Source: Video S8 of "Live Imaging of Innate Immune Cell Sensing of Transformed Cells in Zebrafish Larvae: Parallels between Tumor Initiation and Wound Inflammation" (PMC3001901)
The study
The authors express oncogenic human HRAS (V12RAS) in cells of the skin of living zebrafish larvae and film how the larva's innate immune cells behave around these cells. Larvae are mounted on their side in agarose with anaesthetic and imaged by confocal microscopy at 28°C.

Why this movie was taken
It is a close view of individual leukocytes near a V12RAS cell. The larva is Tg(kita:GalTA4, UAS:V12RASeGFP, fli:eGFP, LysC:DsRed). V12RAS fused to eGFP (bright green) marks mucus-secreting skin cells carrying the oncogene; the fusion protein is targeted to membranes. fli:eGFP gives myeloid leukocytes a paler, cytoplasmic green. LysC:DsRed (red/orange) marks leukocytes that are largely neutrophils. Printed labels and arrowheads use magenta for a Fli+ LysC- MPO(low) macrophage, seen only as faint green, and red for Fli+ LysC+ MPO(high) neutrophils. Single panel, 36 frames; no clock is printed, but the methods give 1 frame per min for the videos. Scale bar 40 µm. The larva's age is not stated for this movie.

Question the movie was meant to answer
How do individual leukocytes and a V12RAS cell behave, in shape, position and contact, when they are close to each other?

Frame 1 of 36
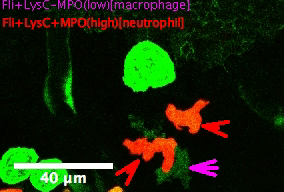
The skin here holds isolated mucus-secreting cells expressing V12RAS, a form of RAS locked in its active GTP-bound state, and patrolling innate leukocytes that may detect them. Neutrophils and macrophages normally crawl through larval tissue by actin-driven protrusion and rear contraction, steered by chemical cues. In other work from this system, hydrogen peroxide made by the transformed cells and their neighbours helps draw leukocytes in, as it does at wounds. The movie asks what follows at close range: whether leukocytes touch, probe or engulf the oncogenic cell, and whether that cell responds.

At the start, the central V12RAS cell is compact and dome-shaped, about 20 µm across, with a slightly uneven lower margin, and no labelled leukocyte touches it. Two LysC+ neutrophils lie nearby, the closer within about 10 µm. Both are irregular, with blunt lobes and extensions rather than the rounded form of resting cells, so they are probably already motile, though one frame cannot give a direction. The macrophage, LysC-negative and only faintly fli-positive, spreads broadly beside and apparently behind the lower neutrophil; their overlap may be contact or different depth. Two more V12RAS cells sit nearby, and paired fli-positive walls probably outline a vessel.

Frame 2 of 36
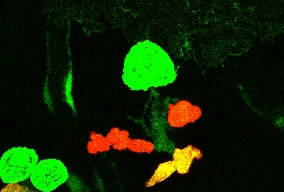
The macrophage has polarised toward the central V12RAS cell and now reaches it. Its body has shifted up between the two neutrophils, and a tapering process extends about 15 µm to meet the V12RAS cell's underside, with finer branches spreading sideways. Actin polymerisation probably drives this protrusion, and a signal from the oncogenic cell may steer it, though one approach cannot exclude chance patrol. The tip appears to touch, but a gap in depth would look the same.

The neutrophils act independently. The lower one has slid roughly 15 µm sideways, out of its overlap with the macrophage, and stretched into a knobbly strand, as crawling cells do when squeezing through tissue. The nearer one has pulled in its extensions and rounded up without closing on the target. A third LysC+ leukocyte with stronger fli:eGFP has appeared below, perhaps the cell glimpsed at the edge earlier. The V12RAS cell keeps its dome shape, but a hair-fine filament about 4 µm long now lies along its flank, away from the macrophage's tip. It is as bright as V12RASeGFP membrane and touches no visible leukocyte, so its cause is open.

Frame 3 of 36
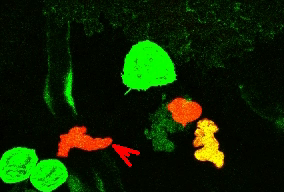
The macrophage's probe was brief. It has withdrawn its long process, leaving a gap of several micrometres below the central V12RAS cell, and gathered into a lobed mass with short stubs. Its faint signal shows on both sides of the rounded neutrophil, so the two cells overlap or touch. A short touch followed by retraction fits sampling rather than engulfment.

The V12RAS cell's fine flank filament has gone, so such threads can last less than a minute, and a clearer spike about 4 µm long now projects from its lower margin, roughly 10 µm along from the macrophage's apparent contact site. It carries the membrane-targeted V12RASeGFP, so it is oncogenic-cell membrane, probably an actin-driven filopodium or a drawn-out tether. It ends free of any visible leukocyte, so what triggered it is open.

The arrowed neutrophil has crawled about 14 µm in a minute, almost to the neighbouring V12RAS pair, trailing a narrow tail. The leukocyte with stronger fli:eGFP has moved about as far, up beside the rounded neutrophil, which has scarcely shifted.

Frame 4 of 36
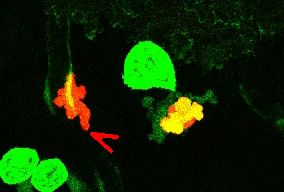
The central V12RAS cell has changed shape on the side facing the leukocytes. The corner of its lower margin nearest them has extended about 3–4 µm into a point, the underside beside it now arches inward, and the earlier spike is gone. The macrophage has sent processes out again, two ending in rounded knobs, and its upper edge appears to meet that point. Either the oncogenic cell is protruding toward the macrophage, or adhesion to the macrophage is pulling its membrane out; one frame cannot separate these.

The leukocyte with stronger fli:eGFP has crawled about 14 µm onto the rounded neutrophil, so three leukocytes now overlap beneath the V12RAS cell. They may be clustering through shared cues, or be stacked at different depths.

The arrowed neutrophil turned away from the V12RAS pair without a clear contact and moved about 17 µm to overlie the vessel wall, its lobed front leading and its tail trailing. Its mixed signal there is probably overlap with fli-positive endothelium, rather than new expression. Proximity alone did not hold it.

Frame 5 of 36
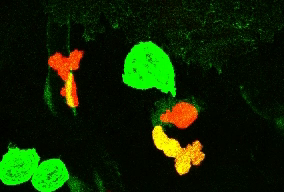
The central V12RAS cell is extending its point further toward the macrophage, so this is a sustained shape change, not a flicker. The corner has lengthened by another 2–3 µm into a narrow tip, giving the cell a teardrop outline. The macrophage has withdrawn its knobbed processes but stays beneath the tip, apparently meeting it. Active RAS could drive actin-based protrusion here, though adhesive pulling remains possible.

The leukocyte cluster was transient: the leukocyte with stronger fli:eGFP has crawled about 14 µm away, stretched into a strand whose narrow end still lies beside the macrophage. The tip grew as it left, so its pull is an unlikely cause. The rounded neutrophil has put out a blunt lobe over the macrophage.

The other neutrophil has advanced about 9 µm along the vessel with a forked front. Its mixed signal stayed aligned with the vessel wall, supporting overlap. Small projections have appeared on one cell of the V12RAS pair. They are much dimmer than its V12RASeGFP membrane and match the macrophage's faint fli:eGFP, so they are probably the edge of a dim, LysC-negative leukocyte touching that cell.

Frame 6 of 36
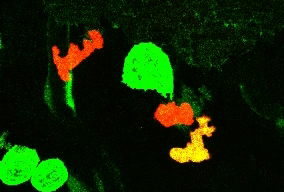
The central V12RAS cell is keeping its protrusion while its neighbours change. The macrophage's visible signal has shifted about 10 µm sideways, past the tip, with a remnant below the neutrophil. The tip has nevertheless thinned, forked and advanced another 1–2 µm. Because faint macrophage signal still borders the tip, this could be protrusion by the oncogenic cell or membrane drawn out by an adhering macrophage. In another movie of this study (Video S9), threads that its labels call tethers run from V12RAS cells toward a neutrophil and a macrophage as these move off. The formerly rounded neutrophil has spread into a two-lobed shape directly under the tip, within about 1 µm, so it may now be the one in contact.

The leukocyte with stronger fli:eGFP has turned back, withdrawing its narrow end and sending a branched front up to the macrophage's other side. The vessel neutrophil has extended about 8 µm off the wall, narrowing its distance to the V12RAS cell; the exposed wall remains fli-positive, confirming overlap.

The small projections on the V12RAS pair have given way to a larger patch of faint signal abutting the same cell, as expected if a dim leukocyte is arriving there.

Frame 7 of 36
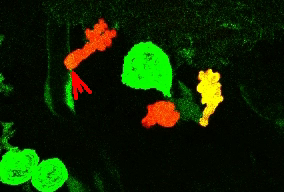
The macrophage is staying at the oncogenic cell's protrusion while the neutrophils move more freely. As the neutrophil beneath the tip shifted about 5 µm aside, it exposed a continuous wedge-shaped macrophage, so last frame's separate patches were probably one partly hidden cell. Its body lies beside the tip, nearly touching it, and a pointed process runs up along the V12RAS cell's flank, as if probing. The V12RAS protrusion has persisted but lost its fork and shortened by about 1 µm, so its fine ends turn over within a minute.

The leukocyte with stronger fli:eGFP has crawled about 20 µm past the macrophage, lobed front leading and narrow tail still against it. It passed some 10 µm from the V12RAS cell without turning in. The vessel neutrophil has withdrawn its competing branch and committed to one lobed front, now within about 8 µm of the V12RAS cell.

Beside the V12RAS pair, the faint fli-positive signal has grown into a branched shape, supporting a dim leukocyte there; the abutting cell bulges on that side.

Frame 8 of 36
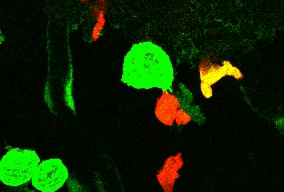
A neutrophil has now made the clearest contact yet with the central V12RAS cell. It crawled about 5 µm back, drew in its side extension and sent a narrow tip up to the oncogenic cell's protrusion, where a thin strip of mixed LysC and V12RASeGFP signal shows touching or overlapping membranes. The protrusion is meanwhile 1–2 µm shorter and blunter, with a small curl left at its side. It may be retracting on its own, or contact may have remodelled it; I see no piece of V12RAS membrane taken away.

The macrophage stays alongside, narrowed against the neutrophil's flank, its pointed probe now blunt. The leukocyte with stronger fli:eGFP has let go of it and split into diverging arms, probably choosing a new direction.

The vessel neutrophil has stretched thin and moved past the V12RAS cell without closing in, while another LysC+ cell arrives from below. Beside the V12RAS pair, both the dim branched signal and the bulge have largely gone together, consistent with a contact-linked shape change.

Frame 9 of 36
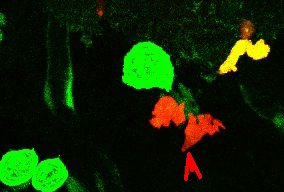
The neutrophil's contact with the central V12RAS cell lasted about a minute. It has withdrawn its tip, leaving a gap of about 2 µm, and now extends lobes on the far side. The oncogenic cell's point remains, its curl resolved into a smooth corner, and the neutrophil carries no visible V12RASeGFP away. This looks like touch and release, not engulfment, and the point evidently does not need that neutrophil to hold it out. Faint macrophage signal reaches into the gap, so adhesion to the macrophage could still contribute.

The newly arrowed neutrophil has crawled about 20 µm to the macrophage's far end, with a broad ragged front and a tapered rear. It now meets or overlaps the leukocyte group rather than the oncogenic cell. Signals from those leukocytes may be steering it, although the target lies in the same direction and it may simply be passing. The leukocyte with stronger fli:eGFP has committed to a path away, and the vessel neutrophil is leaving view.

Both cells of the V12RAS pair now bear a tiny spike with no visible leukocyte at either. They may be spontaneous protrusions, though a dim leukocyte lay beside one of these cells in the last two frames, so a membrane tether left there is also possible.

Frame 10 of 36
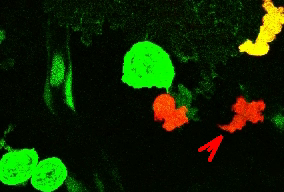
The central V12RAS cell now reaches the neighbouring neutrophil by a fine thread. Its broad point has drawn back, leaving a V12RASeGFP-bearing filament about 2 µm long that meets the neutrophil's smooth, rounded top. The oncogenic cell may be extending a filopodium, or a membrane tether may have been left as the corner retracted against an adhesion. The neutrophil's near side moved up by only about 1 µm, while its far side put out lobes, so strong pulling is not obvious. The macrophage has shortened into a leaf shape beside them, still close to the thread.

The arrowed neutrophil did not stay with the other leukocytes; it passed the macrophage and crawled about 19 µm away, lobed front leading and thin tail trailing. The leukocyte with stronger fli:eGFP also continues to leave. Nearness therefore does not commit a leukocyte to stay.

Faint branched fli-positive signal now touches one cell of the V12RAS pair, probably another dim leukocyte. An oval fli-positive body has appeared between the vessel walls, possibly a blood-borne cell or endothelium entering focus.

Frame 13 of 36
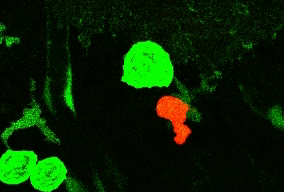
The neutrophil met the central V12RAS cell once more and let go, and the oncogenic cell then lost its protrusion. The neutrophil first sent a tapered tip up to the thread, with mixed LysC and V12RASeGFP signal where they met. A minute later the two had separated, and the oncogenic corner had retracted to a blunt edge. The neutrophil now rests about 3–4 µm away, rounded on the near side, its lobed extension pointing outward. It carries no visible V12RASeGFP, so again this looks like touch and release. Retraction coinciding with release suggests adhesion helped hold the thread, though spontaneous withdrawal fits too.

The macrophage stayed and now extends a narrow process to the V12RAS cell's lower flank, which has not responded.

The dim cell by the V12RAS pair is now arrowed as a macrophage; it has spread into three long arms, one still reaching the pair. Both departing LysC+ leukocytes have left view. The oval body vanished within a minute while the vessel walls stayed, favouring a blood-borne cell.

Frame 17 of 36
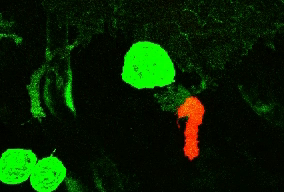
The neutrophil and macrophage have exchanged places at the central V12RAS cell. The neutrophil pulled in its outward lobe and advanced a pointed tip to within 1–2 µm of the oncogenic cell, but within another minute it fell back, then stretched away, and it now lies about 8 µm off. The macrophage withdrew its flank process, pushed into the opening and spread as a broad sheet under the V12RAS corner. It may be displacing the neutrophil, or simply filling the space it left. The oncogenic cell keeps only a tiny corner point and is not visibly being engulfed.

The other macrophage held a thin process on one cell of the V12RAS pair for about three minutes, then withdrew and settled along the vessel. A spike of about 3 µm now stands at that contact site, probably a V12RASeGFP membrane tether drawn out by adhesion, though a filopodium is possible. Another neutrophil briefly overlapped both paired cells and left, without obviously changing them.

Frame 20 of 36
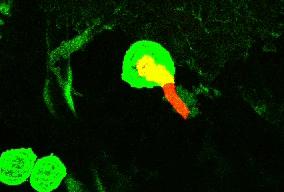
The neutrophil has reversed and made its most extensive approach yet to the central V12RAS cell. It first shortened and broadened, then sent blunt lobes across the macrophage, and within the last minute its front surged about 17 µm while its rear followed by roughly 10 µm. Its leading half, about 15 µm long, now overlaps the V12RAS cell, as the mixed LysC and V12RASeGFP signal shows. It is probably crawling over or under that cell, whose outline barely changes; entry into it, or separation in depth, cannot be excluded. The neutrophil is not engulfing it.

The macrophage's visible signal has shifted outward along the neutrophil's flank, so it did not durably displace the neutrophil, as I had suggested.

The arrowed vessel macrophage has withdrawn its lower arm and moved its body into a long process crossing the vessel, with a side branch remaining at the wall. On the paired V12RAS cell, the spike collapsed to a nub within a minute, showing that it was short-lived but not whether it was a tether or filopodium.

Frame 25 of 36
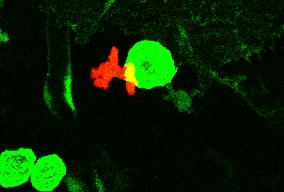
The neutrophil has crossed the central V12RAS cell and is emerging on its far side. Its front first split into several lobes while its rear thinned to a tail, the usual sign of actin-driven spreading ahead of rear contraction. Within about two minutes small protrusions passed the far edge, and a minute later the tail had pulled in. The neutrophil then hugged that margin as a crescent, sent out two arms and committed to one; roughly 13 µm of it now lies free.

Protrusions emerging at several points, with the V12RAS cell left whole, favour crawling over or under it rather than entering it. The emerged part carries no obvious V12RASeGFP. The oncogenic cell's far lower corner rounded off as the neutrophil spread there, so contact may have remodelled it, though spontaneous retraction is possible.

The nearby macrophage did not follow: it drew into a compact body with fine processes, one reaching the V12RAS cell's lower margin. Beyond it, long, thin, dim LysC-negative processes have appeared in the surrounding tissue, probably another macrophage arriving. The vessel macrophage stretched out, released the vessel and has almost left view.

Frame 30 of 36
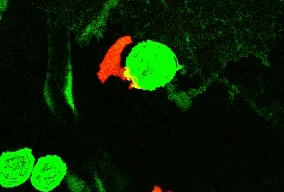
The neutrophil turned back from the far side and crossed the central V12RAS cell again. It first sent an arm around the oncogenic cell's flank to its top, and within another minute most of its body overlapped that cell, with front lobes at the lower margin and a tail curling behind. It then reversed: the former tail side became a new front that retraced the same curved route, probably because actin assembly and rear contraction swapped ends. It now lies along the flank as a crescent, with a small foot still overlapping the edge. Repeated return suggests a persistent local cue or adhesion, but not engulfment: the V12RAS cell stays whole and the neutrophil carries no obvious V12RASeGFP.

The macrophage behaves differently, keeping a slim process at the V12RAS cell's lower margin for about five minutes while extending another arm outward. Another LysC-negative, fli-positive cell, perhaps the vessel macrophage reaching down from out of view, extended a branched arm to within about 4–5 µm of the V12RAS cell's opposite flank and withdrew it within the last minute. On that flank a spike has grown to about 2.5 µm, with faint strands lying at its tip, so a membrane tether or a filopodium is possible.

Another LysC+ leukocyte is entering below.

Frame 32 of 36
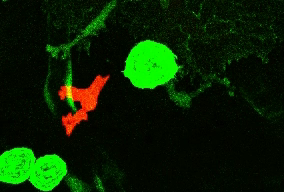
The neutrophil has let go of the central V12RAS cell and is crawling away. It first narrowed its contact to one rounded foot, about 3–4 µm across, overlapping the oncogenic cell's flank, while branched protrusions formed on the opposite side. Within the next minute the foot came free and the body moved roughly 16 µm, leaving a tapered rear about 6 µm from the target. Its two fronts now compete, one overlapping the vessel wall. Its free body again carries no obvious V12RASeGFP. A speck about 1 µm across did appear just outside it during release, bright in the eGFP channel, then moved and dimmed within a minute. It could be a shed scrap of oncogenic-cell membrane or a passing particle.

Where the foot detached, the oncogenic cell now has a blunt corner with a spike about 1 µm long. Adhesion probably drew this membrane out during release, although active protrusion could look similar. The opposite spike has shortened.

The macrophage still holds its process at the lower margin, so its contact lasts longer than the neutrophil's. Another LysC-negative, fli-positive cell has extended a branched arm about 15 µm across the vessel, possibly the vessel macrophage returning. The LysC+ leukocyte entering below left within a minute.

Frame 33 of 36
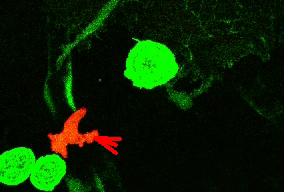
The neutrophil has settled its two competing fronts and moved from one oncogenic cell to another. It withdrew the front over the vessel, where the wall stays fli-positive, and crawled roughly 15 µm along the other, trailing a curved rear. Its broad leading edge now meets or nearly meets one cell of the V12RAS pair, which keeps its outline. A cue from the pair may have steered it, though chance patrol remains possible.

On the central V12RAS cell, the spike at the release site has collapsed within a minute, leaving the blunt corner. A new V12RASeGFP-bearing spike about 3 µm long stands on the upper margin with no leukocyte detectable beside it. An active filopodium is plausible, but the neutrophil had arched over this margin a few minutes earlier, so membrane drawn out then and springing free late cannot be excluded.

The macrophage still touches the lower margin but has shortened its outward arm. The fli-positive cell at the vessel has swapped its branched end for a single tapered tip.

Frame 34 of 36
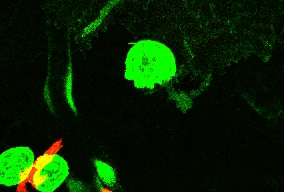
The neutrophil has gone from meeting the V12RAS pair to squeezing through it. Within a minute it crawled roughly 19 µm, gave up its branched shape for a narrow strand and threaded the junction between the two cells. Its front already emerges on the far side while a straight rear about 8 µm long trails behind. Mixed LysC and V12RASeGFP signal along both facing margins shows it touching or overlapping both cells. They stay whole, but a strip about 2 µm wide without V12RASeGFP now separates part of the junction where they abutted a minute ago, so the neutrophil is probably wedging them apart. This fits crawling between or across them, not engulfment.

The central V12RAS cell keeps its upper spike, now at a different angle and still without a visible leukocyte. Its lower margin has become stepped, having drawn back next to where the macrophage's process still reaches it; contact may have remodelled it, or the edge may have retracted on its own.

The fli-positive cell at the vessel has withdrawn its tip by about 16 µm. A bright oval body, about 10 µm long, has appeared nearby, with LysC signal beneath it; its identity is unclear.

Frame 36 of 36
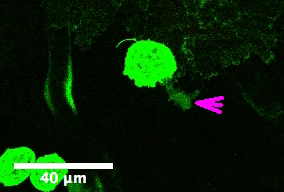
The central V12RAS cell's upper spike has lengthened into a long, curved filament. The V12RASeGFP-bearing thread grew from about 3 to 8 µm, mostly in the first minute. No fli or LysC signal above background surrounds its tip as it grows, which favours active, actin-driven protrusion by the oncogenic cell. Its bowed, free end does not settle the matter: in another movie of this study (Video S9), a thread labelled as a macrophage tether also curves, and stays for minutes after the macrophage has moved off. An unlabelled or out-of-plane contact could be missed here.

The neutrophil drew its tail through the junction of the V12RAS pair within a minute and left view by the next. The pair stays whole and its narrow gap has largely closed, supporting temporary wedging rather than engulfment.

The macrophage, now arrowed, has shortened its outward arm but still reaches the central cell's lower margin, about eleven minutes after this contact was first noted. It persists where the neutrophil repeatedly touched and released.

The fli-positive cell at the vessel has left. The oval body vanished within a minute, perhaps a passing blood cell.

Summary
V12RAS locks skin cells into active RAS signalling, and innate leukocytes crawl among them by extending fronts and retracting rears. At about 1 min, the macrophage briefly touched or nearly touched the central V12RAS cell. From 3–5 min, that cell extended a forked point bordered by the macrophage and a neutrophil. The neutrophil made short contacts, including by a V12RASeGFP-bearing thread at 9 min; by 12 min they had separated and the protrusion had retracted. The neutrophil overlapped the cell at 19 min, had largely crossed by 24 min, then returned, crossed again and reversed by 29 min. It released the cell at 31 min, threaded between the paired V12RAS cells at 33 min and had left by 35 min. The macrophage, by contrast, kept a process at the central cell's lower margin for about the last 11 min. That cell ended with a curved filament about 8 µm long. All three V12RAS cells stayed whole; other leukocytes passed by or left.

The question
The movie answers this partly. Neutrophils are lobed, fast and repeatedly in contact, touching and releasing (frames 8–13), crossing (20–30) and detaching (32). The macrophage probes with slim processes and can hold contact longer (25–36). The V12RAS cell changes shape too, with points, threads and spikes mostly beside leukocytes or where one has just been (4–10, 17, 29–32), but also where none is detectable (2–3, 33–36). Nearness does not commit a leukocyte to stay (9–10). No engulfment is visible: the neutrophil's free body gains no eGFP signal after contact, although a 1 µm speck of unknown origin appeared beside it at release (31). Elsewhere in this system, neutrophils and macrophages do engulf material from oncogenic cells (PMC7226149). Flat views cannot separate touch from overlap in depth, and without control cells the movie cannot show that V12RAS, or leukocyte contact, causes these behaviours.

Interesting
1. The oncogenic cell grew a free, bowed filament with no detectable leukocyte at its tip (33–36). RAS-driven actin may make filopodia without contact. But the neutrophil had arched over that margin minutes before, and in Video S9 a thread labelled as a macrophage tether also stays bowed after the macrophage leaves. Low to moderate confidence; test with an F-actin reporter, leukocyte-depleted larvae and control cells expressing membrane-targeted eGFP.

2. The neutrophil turned back to the V12RAS cell, then swapped front and rear and retraced its path (25–30). A local cue, perhaps hydrogen peroxide, or adhesion may retain it. The reversal is clear, the cause is not; test with a front-polarity (PI3K) sensor, peroxide inhibition and comparison of return rates at control cells.

3. A neutrophil threaded between the paired V12RAS cells (34–36). A gap of about 2 µm opened where they had abutted a minute before, then largely closed. It probably wedged open a weak junction, though it may have passed above or below. Modest confidence, from one event; test with fast 3D imaging and a junction reporter such as tagged E-cadherin, comparing normal neighbours.

